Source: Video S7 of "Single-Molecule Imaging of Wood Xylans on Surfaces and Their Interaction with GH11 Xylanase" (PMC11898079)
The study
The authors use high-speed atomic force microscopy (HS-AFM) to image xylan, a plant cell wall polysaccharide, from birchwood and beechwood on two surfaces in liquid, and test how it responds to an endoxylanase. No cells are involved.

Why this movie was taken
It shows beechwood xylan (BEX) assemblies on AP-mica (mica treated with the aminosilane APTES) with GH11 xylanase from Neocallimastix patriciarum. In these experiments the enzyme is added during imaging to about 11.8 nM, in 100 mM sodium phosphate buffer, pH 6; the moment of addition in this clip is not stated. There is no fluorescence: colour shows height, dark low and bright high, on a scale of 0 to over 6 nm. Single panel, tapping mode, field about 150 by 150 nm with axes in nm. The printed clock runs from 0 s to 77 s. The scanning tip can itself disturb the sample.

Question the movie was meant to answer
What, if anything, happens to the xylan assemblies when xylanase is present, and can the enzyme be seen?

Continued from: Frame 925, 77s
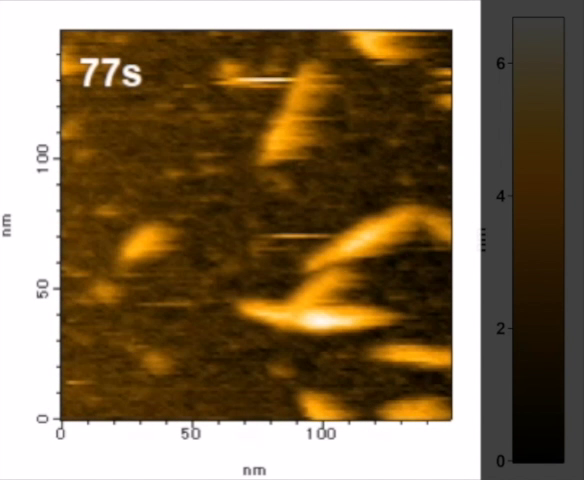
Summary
Beechwood xylan chains pack into bundles a few nanometres high. Their negative acidic groups probably hold them to the amine-coated surface through many weak, reversible contacts, so bundles can pivot, slide, pack together or let go. In the first 17 s, loose upper-left xylan slides, turns and breaks up, while the central and lower-left bundles mostly hold. At 25.75 to 26 s both the central group and the lower-left pair rearrange, and at 31.25 to 31.75 s the central fork becomes one straight rod of about 60 nm. A visiting bundle appears beside the lower-left pair at 46 to 47 s, and by 47.5 s the anchored part there is broader. The central rod is displaced at 50.5 s, recovers by 50.75 s, then leaves within one scan at 61 s. Between 63.75 and 66.25 s the imaged area slides and shears, exposing other xylan. One assembly over 100 nm long loses most of its length from 64 to 64.25 s, and several neighbours are gone by 64.75 s, probably by detaching. To 77 s, anchored bundles persist while loose ones leave, enter or flicker. The tip may have driven some of this motion.

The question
The movie answers this partly. It shows clearly that the assemblies move, pack and detach (26, 31.75, 47.5, 61 and 64.25 s), but not that xylanase causes this. Several apparent losses reverse (34, 50.75 and 68.5 s), and one bundle is caught turning and sliding off (70.75 to 71.25 s), so movement explains them better than cutting. The one possible erosion is modest: the central rod becomes slimmer and 3 to 4 nm shorter between about 40 and 48 s, then stays steady until it leaves. A tip change or tighter packing could explain that as well as lost chains. The enzyme cannot be identified. Small particles rise from about 2 to 5 per 1000 nm² between 0 and 60 s, but most stand near 1 nm, below the 3.2 nm the same study reports for this xylanase on bare mica. A few come close to that height, notably beside the central rod from 47.5 to 49.75 s and beyond its other end from 50.5 s. The addition time is unknown and the clip has no enzyme-free comparison.

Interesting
Bundles seem to pack side by side (26, 31.75 and 47.5 s). Lateral cohesion could compete with surface binding and might hide backbone from enzyme. I am moderately confident of packing in the first two cases, less in the last. Enzyme-free movies at several forces, with and without the acidic groups, would test it.

Long-stable xylan can leave within one scan (61 and 64.25 s) while neighbours stay. Many weak contacts may fail together, and the amine coating may be patchy. I am fairly sure of the abrupt loss, but not its cause. Varying salt, tip force and scan rate, and adding catalytically dead enzyme, would separate charge, tip and enzyme effects.

Small particles accumulate over the first minute without a drop in background noise. They could be enzyme, xylan fragments or xylooligosaccharide debris settling on the surface; a sharper tip probably explains part of the early rise. In another enzyme movie from this study, texture between the bundles likewise increases over minutes. I am fairly confident of the rise, not of what the particles are. After 63.75 s tip contact changes and the counts are no longer comparable. Bare AP-mica imaged before and after timed enzyme addition, plus labelled enzyme, would test this.

